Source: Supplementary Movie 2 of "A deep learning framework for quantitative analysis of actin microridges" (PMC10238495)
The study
The authors film the outer skin (periderm) of living, anaesthetised wild-type zebrafish embryos at about 2 to 2.5 days and train a neural network to segment microridges, the actin-rich protrusions on the cells' apical surface, so that their shape and movement can be measured.

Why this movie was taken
It is an example time series of one tracked periderm cell; the text indicates it is from the flank, with Movie 1 as the yolk example, though the file's own caption does not say so. Embryos carry Tg(actb1:GFP-utrCH), which labels F-actin. Left: the extracted cell in greyscale (mean of the confocal slices through the periderm), resized to 256 x 256 pixels; intensity bar 0 to 255. Right: apparently the network-segmented microridges of the same cell, in false colour for intensity scaled 0 (blue, also background) to 1 (red), axes in µm (field about 22 µm). Everything outside the cell is masked. 21 frames, about 0.55 min apart, clock 0.0 to 11.1 min. Scale bar length not stated.

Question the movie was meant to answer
How, if at all, do the microridge pattern and the actin intensity within it change over minutes in a single cell?

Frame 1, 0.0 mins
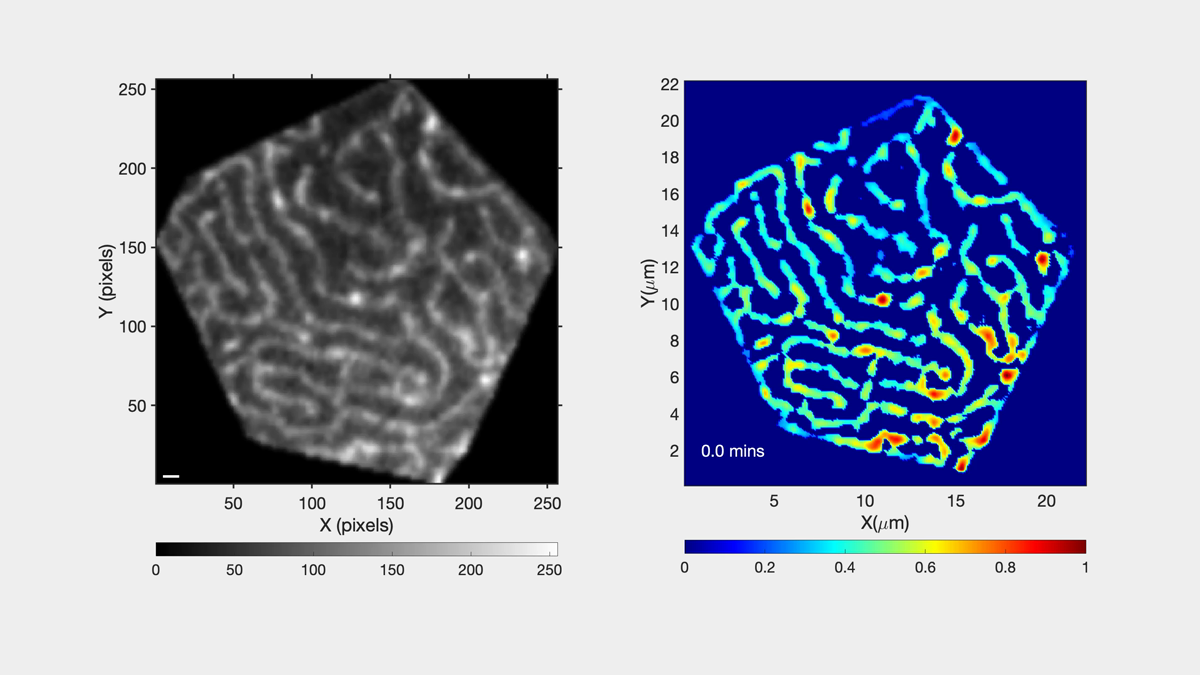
This is the apical surface of one periderm cell, part of the flat outer layer of the embryo's skin, with straight borders where it meets its neighbours. Its membrane is folded into microridges, long low protrusions filled with F-actin, which the utrophin-CH reporter binds. From other work, ridges assemble when short actin pegs coalesce, with help from cortical myosin contraction; branched, Arp2/3-nucleated actin sustains them and keratin later reinforces them (PMC7535935). Whether myosin II is needed to maintain them is disputed: inhibiting it shortened ridges in one study (PMC4895443) but not in another (PMC4309568). They are thought to organise the mucus-like glycan layer on the skin (PMC6704121). Ridges of 2.5-day larvae have been seen to bend, break and connect between frames two minutes apart (PMC4309568), so the movie asks how far a pattern already laid down rearranges, and whether its actin content fluctuates.

The cell starts with a mature, labyrinth-like pattern: mostly long ridges rather than isolated pegs, spaced roughly a micron apart. Ridges run nearly parallel along one side, fold into nested hairpins and a small whorl in another region, and are sparser and fainter near one border. Actin is uneven along them, with most segments at middling intensity and compact foci near the top of the scale, some at ridge bends or ends and others near the cell edge. These foci could be dense or taller actin, junctions, or remnant pegs; one frame cannot tell which, or whether they last.

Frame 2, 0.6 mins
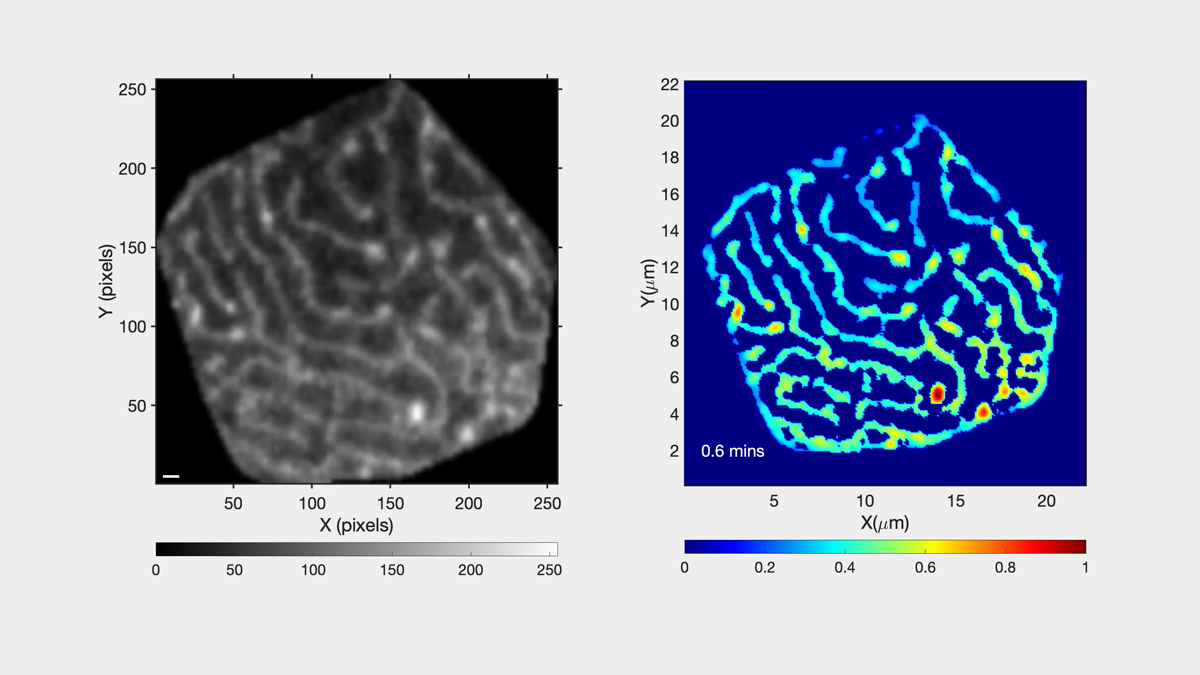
Over half a minute the cell keeps its overall ridge layout but seems to remodel it locally. The parallel array and the large hairpin persist, so the labyrinth is a stable scaffold on this timescale. In the sparser central region, two broken ridges now look continuous. The hooked one runs unbroken to a bright tip, and the ridge just below it has bridged the gap beside its former bright focus, which has faded. Actin assembly filling the gaps, or end-to-end fusion, would explain this, though ridges rising into focus could look similar.

Actin foci turn over faster than ridges: several of the brightest dim, while the small whorl loses its ring shape and a single intense focus lies there. Its actin may have compacted, but that part of the cell is also blurrier.

The blunted corner and bulging side are probably a redrawn cell outline, since junctions rarely move that far so quickly, so losses of edge foci there are unreliable.

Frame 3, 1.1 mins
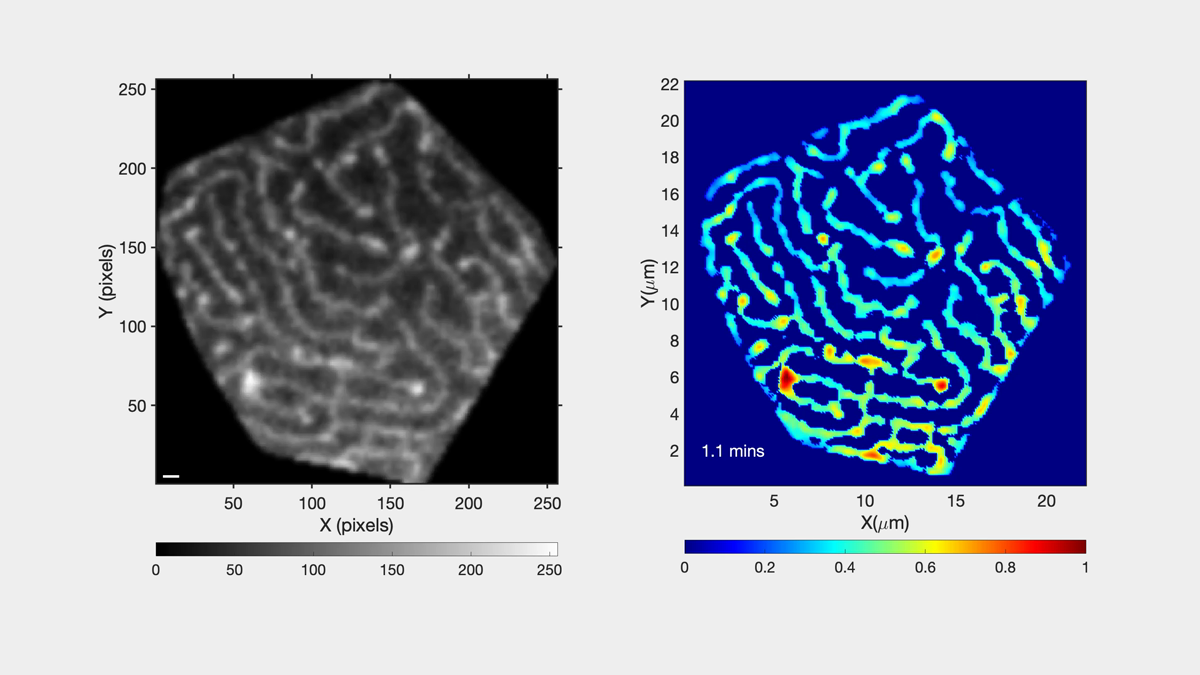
The cell keeps its ridge scaffold, with the parallel array and large hairpin both recognisable, while local connections and actin content shift. In the sparse region, the faint ridge beside the open loop now runs down to the bright end of the arc below, so two ridges appear to have joined end to end at an actin focus. Nearby, the hooked ridge seems to have lost a piece at its hooked end, now a short rod. Joining and breaking may therefore both occur within half a minute, though a thin or slightly out-of-focus stretch could mimic either.

Actin changes faster than layout. The strongest focus now lies near the edge at the closed end of nested ridges, where signal was only moderate, probably through local assembly or clustering. The focus inside the hairpin dims but persists at a ridge tip, which weakens the earlier idea of a compacted whorl. Ridges there and along the far border look clearer, probably from better focus, and the redrawn outline makes the lost edge focus uninterpretable.

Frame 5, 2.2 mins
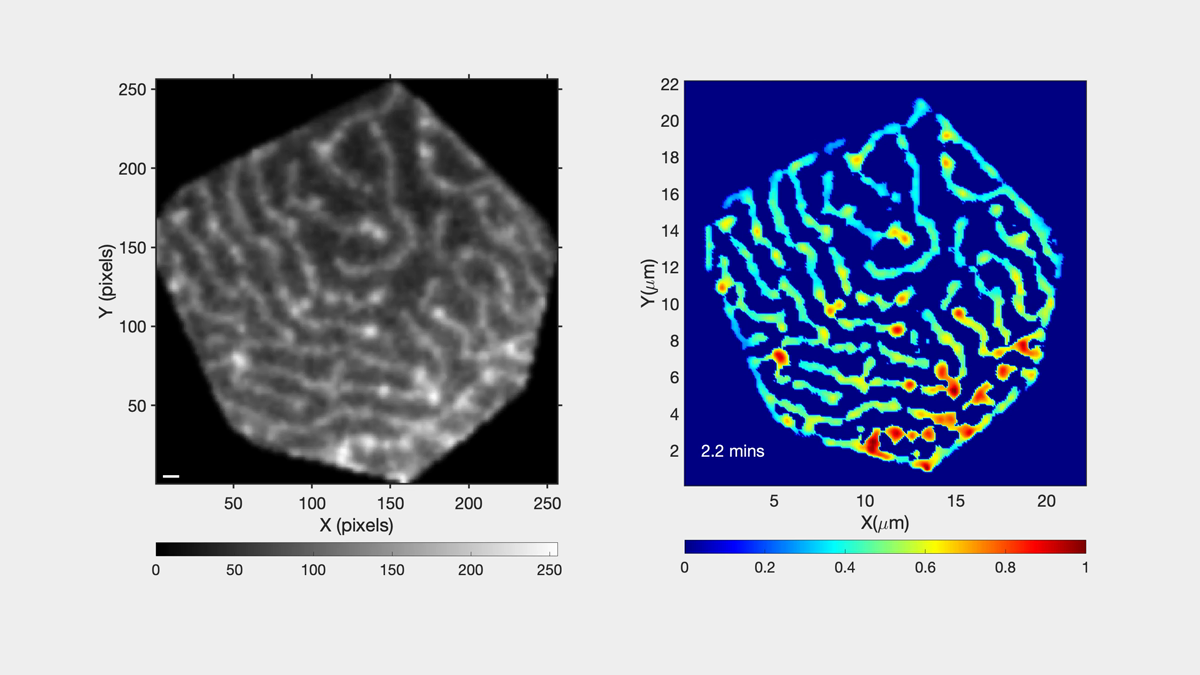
The cell seems to have consolidated one end-to-end joining while its actin foci keep redistributing. In the sparse region, the ridge reaching down past the open loop has taken in the short piece above it and now sweeps into the arc below as one smooth hook. The bright focus that marked the join has dispersed into ordinary ridge signal. Because this connection persists and straightens out, real fusion now looks likelier than a focus artefact. The focus may have been a temporary junction whose actin was remodelled, possibly as cortical tension smoothed the bend.

Not every part of the layout holds: the parallel array and the bright rod inside the hook remain, but the large hairpin's closed end is no longer clear, and foci lie among broken-looking ridge ends there. It may have opened locally. The strong focus near the edge is still about twice as bright as the ridges around it, so it has outlasted the focus at the join. The bright cluster beyond the hairpin lies partly in newly included area, so neighbouring or junctional actin could contribute, and it is weak evidence for assembly within this cell.

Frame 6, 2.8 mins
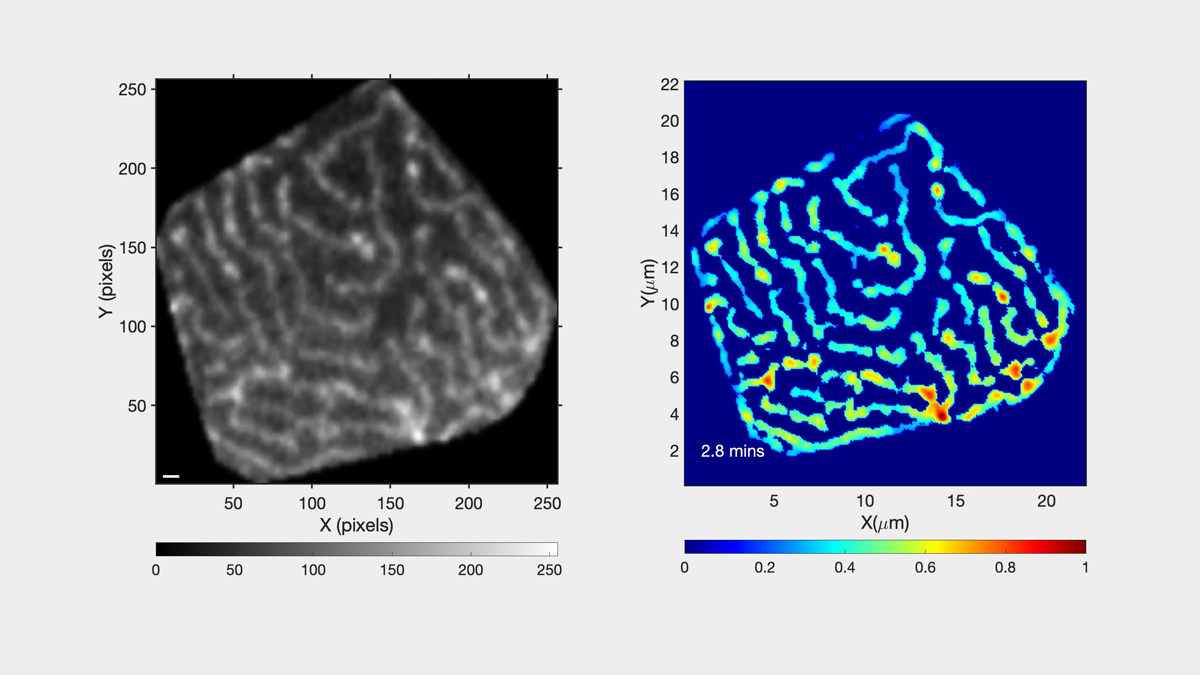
The cell keeps evening out its ridges while its layout holds. The fused hook persists for another interval, which strengthens the case for a real join. Below its arc, a beaded, interrupted row has become a smooth ridge curving concentrically with the arc, and its bright beads have faded. The same row was already one strand at 1.7 min before it beaded, so an existing ridge probably evened out its actin again rather than being assembled from fragments; sharper focus could contribute.

Actin foci have unequal lifetimes. The one at the open loop's corner disperses although its ridge remains, whereas the doublet at the inner ridge tip and the pair near the cell margin persist, and new foci brighten along an arched ridge on the opposite side of the hook from the parallel array. Local assembly or clustering thus seems to vary without redrawing the ridge.

The strong cluster noted last time now falls outside the redrawn outline, so its disappearance does not show actin disassembly. The pattern's overall displacement is likewise probably re-cropping and rescaling, not ridge migration.

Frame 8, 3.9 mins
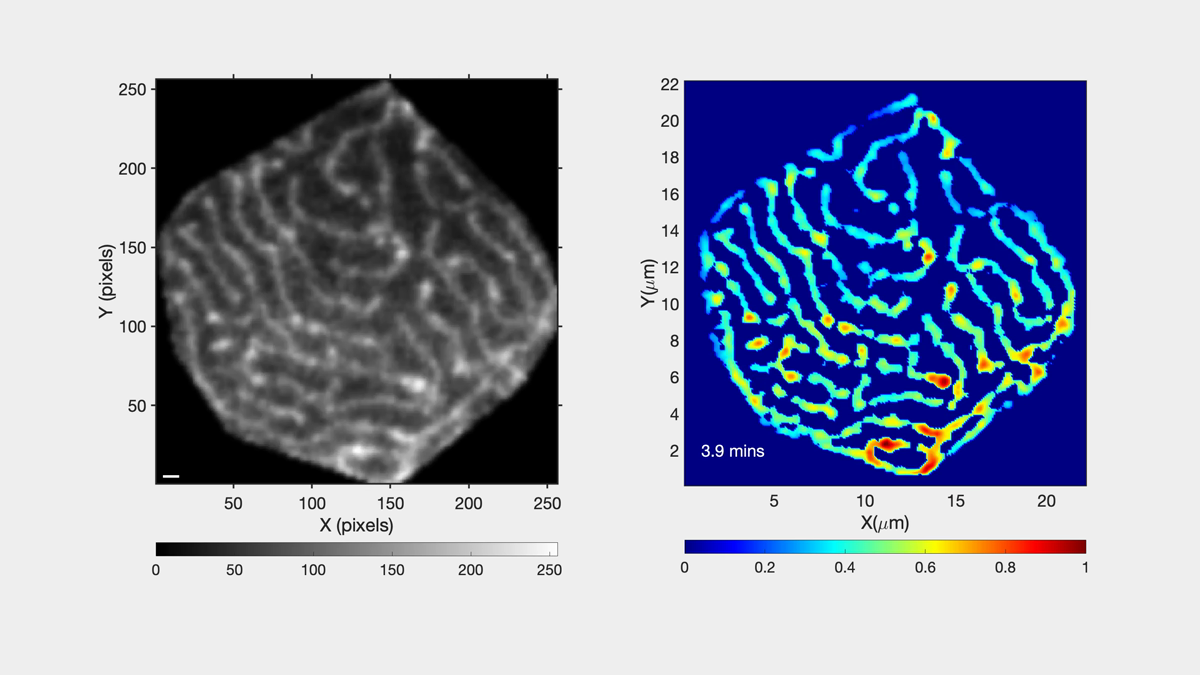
The cell seems to be forming another ridge connection beside the fused hook. The inner ridge's bright tip first comes up against the hook's bend, which also brightens; by now the tip looks continuous with the bend, closing a narrow hairpin with one focus at its turn. Actin assembly at the tip, or cortical contraction drawing the ridges together, could bring this about, though touching ridges may only look fused at this resolution. It fits the earlier idea that foci can mark joining sites.

Nearby, the open loop's angular corner has rounded and its free arm has curled inward, leaving a small fragment behind as its beads dim. Local contraction and actin loss are plausible causes. On the arched ridge, the foci fade but the ridge remains, whereas actin stays concentrated at ridge ends near the lower border.

The intense ring at the lower corner lies in newly included area, so it may be a neighbour's or junctional actin rather than new ridge. The parallel array persists.

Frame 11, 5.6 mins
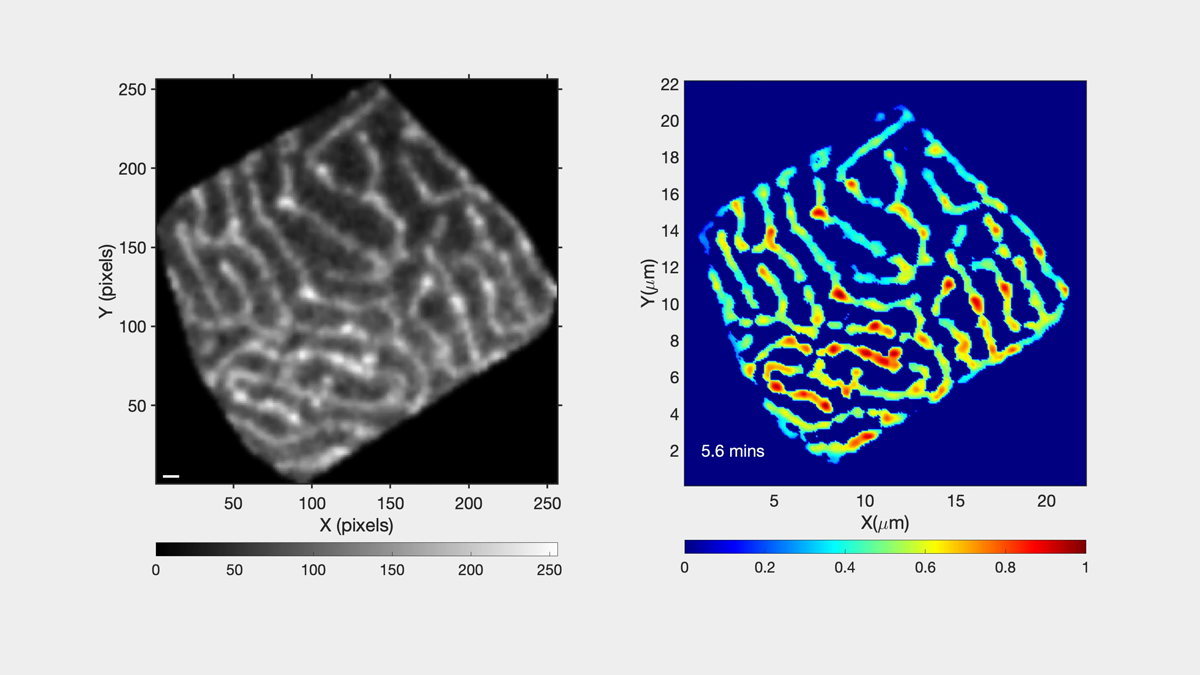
The cell keeps its ridge scaffold and its newest connection through 5.0 min. The inner ridge stays joined to the hook, with two foci at the join at 4.5 min that draw into one cluster by 5.0 min, which supports a real connection where actin keeps being remodelled. Beads gather at the free end of the arc, and the ridge below it gains a bright tip, so actin concentrates at ridge ends as well as at joins. The open loop's free arm stays separate from the hook's descending limb, and nested hairpins near the far border stay recognisable.

The 5.6 min frame should not be read as the next half-minute of this cell's life. Every region differs at once: the loop's arm reaches the hook, the hook is sharply angled, and the far-border hairpins are replaced by near-parallel ridges. Until now, patterns half a minute apart matched closely (correlation 0.66 to 0.83 after alignment), but this frame matches the one before it at only 0.33, worse than it matches the opening frame (0.42). It is very probably out of sequence, so its loop-to-hook connection is a state this cell had at another time, not an event seen to happen now. Its brighter ridges do not show actin enrichment either, because each frame is scaled to its own brightest point. Ridges near the lower corner again fall outside the redrawn outline.

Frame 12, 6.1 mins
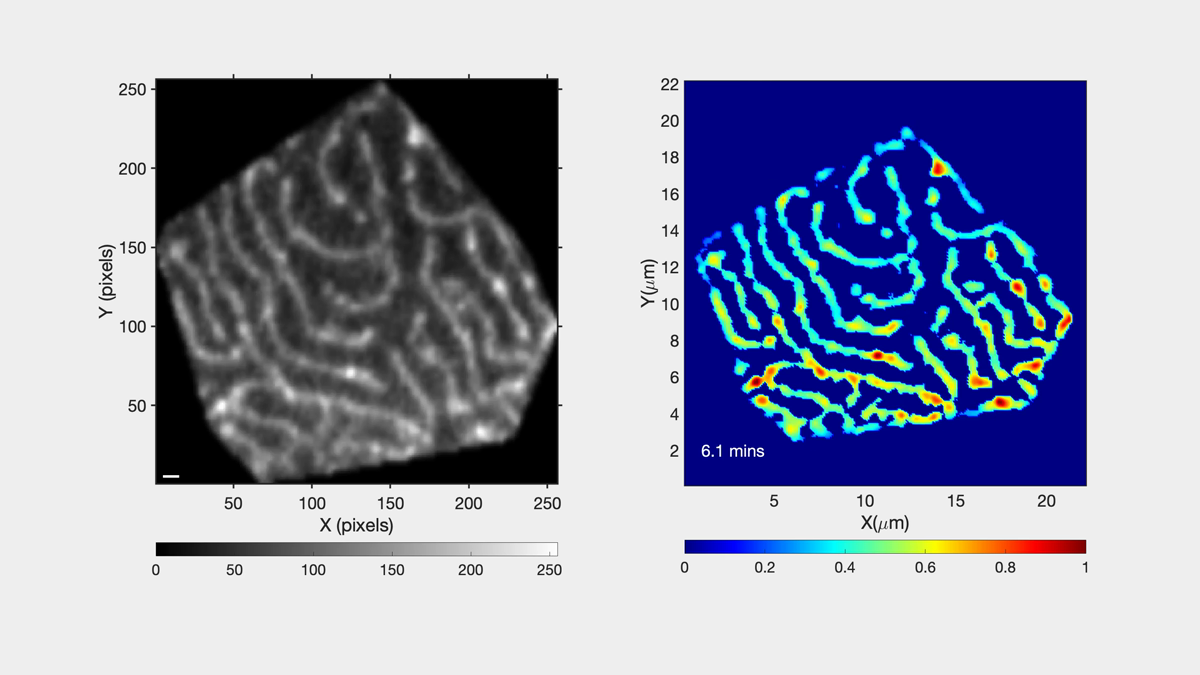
The cell returns to the pattern it had at 5.0 min, which this frame matches far better (correlation 0.73 after alignment) than the frame shown just before it (0.43). The real comparison is therefore with 5.0 min, and the loop's arm was not seen to break away from the hook: it was already separate then.

Measured from 5.0 min, the inner ridge stays connected to the hook while the cluster of actin at the join disperses, leaving a smooth arc. The connection outlasting its focus fits the idea that a focus accompanies the joining and is then remodelled into ordinary ridge. The free arm still ends bluntly, now with a brighter tip and a small punctum in the gap. The arc loses its bright end beads and the ridge below it loses its bright tip, so those accumulations were brief. On the hook's other side, a short rod and the long ridge beneath it, previously linked through a beaded, uneven stretch, now form one smoother strand, probably through actin evening out along an existing link.

The parallel array persists, and the long sweeping ridge near the lower border was already present at 5.0 min. Overall brightness cannot be compared between frames, because each is scaled to its own brightest point.

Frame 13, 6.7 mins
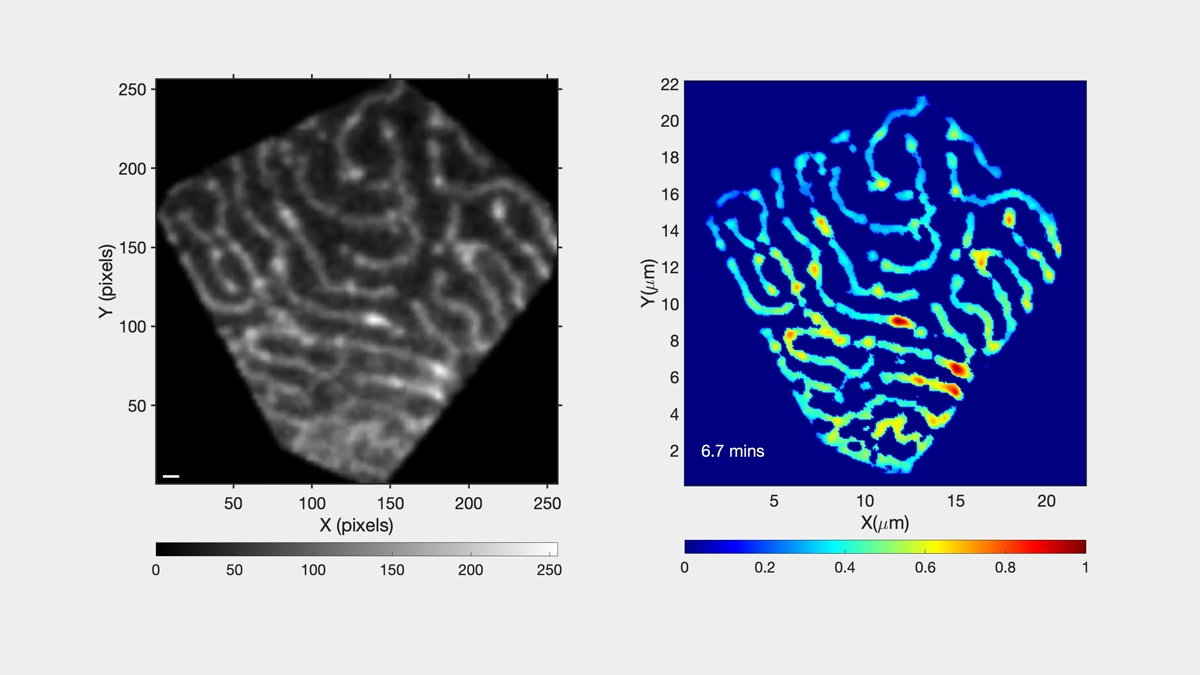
The cell breaks one ridge link while actin concentrates at several ridge ends. On the hook's other side, the rod and the long ridge below it come apart: the bend between them is now a gap with a single bead in it, and the piece below begins at a bright focus. Local actin loss or tension could sever a ridge there, although weaker signal may exaggerate the gap. Foci can therefore mark broken ends as well as joins, and the earlier link was reversible.

The loop's free arm stays detached and its blunt tip gains a focus, while the punctum beside it becomes a short faint bar reaching toward the hook, possibly a new attempt at bridging. The inner ridge stays joined to the hook.

At the outer side of the parallel array, a hairpin already present at the last frame holds, and the inner ridge within it now closes into a small oval, so two ends have probably joined. Two ridge ends beside the redrawn edge brighten strongly, and the focus on the ridge above them brightens too. The hazy lower corner is newly included and may belong to a neighbour.

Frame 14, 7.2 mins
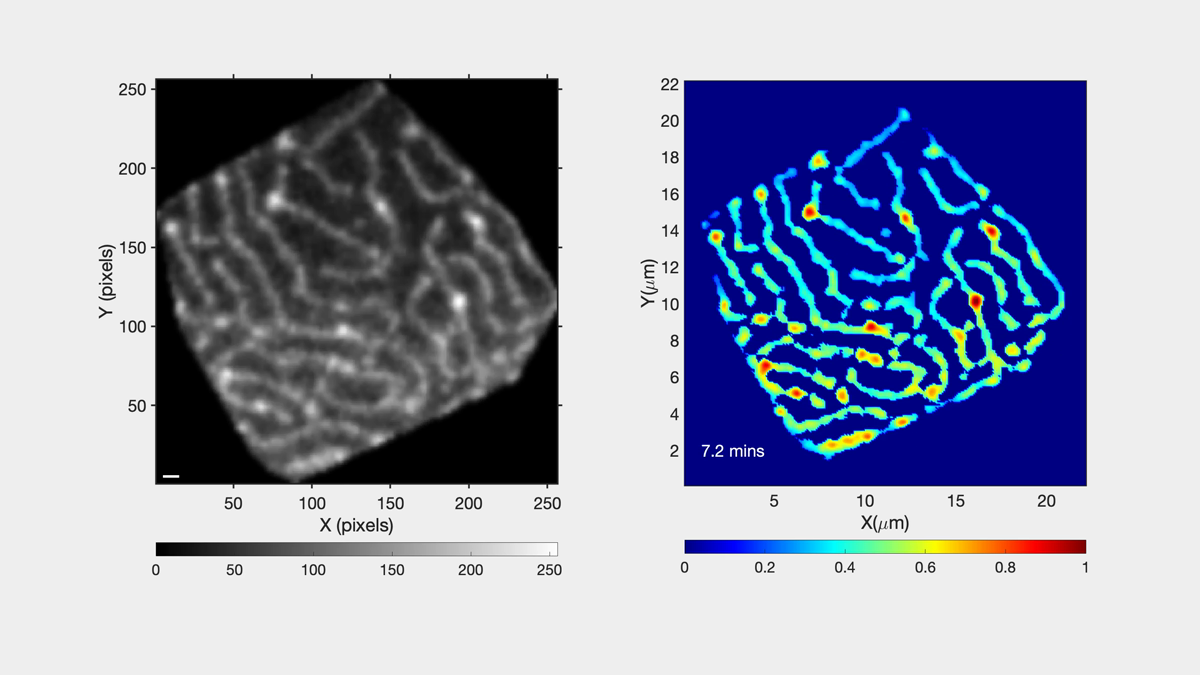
The cell appears here in a different state, not half a minute later. The whole pattern changes at once, matching the previous frame poorly (correlation 0.39 after alignment) but the earlier out-of-sequence frame at 5.6 min closely (0.72). These two frames very probably belong together in time, so the ridge that broke at 6.7 min was not seen to re-form, and the inner ridge, hook and loop cannot be followed from 6.7 min into this frame.

Compared with 5.6 min, the cell keeps the same ridges and changes their connections and actin locally. The open loop's free arm, which met the hook's descending limb there, now ends short of it. On the limb itself actin gathers into a compact focus, about 1.4 times the ridge's typical signal at 5.6 min and 2.2 times here. That focus sits on a nearly straight stretch between two bends, so actin can concentrate without a kink beneath it. The inner ridge meets the hook's elbow in both frames.

Near the far border, a strong focus lies at the same place on the same strand in both frames, so this accumulation may persist. Near the lower border, a closed oval is already recognisable as a less distinct loop at 5.6 min. The parallel array has the same layout in both.

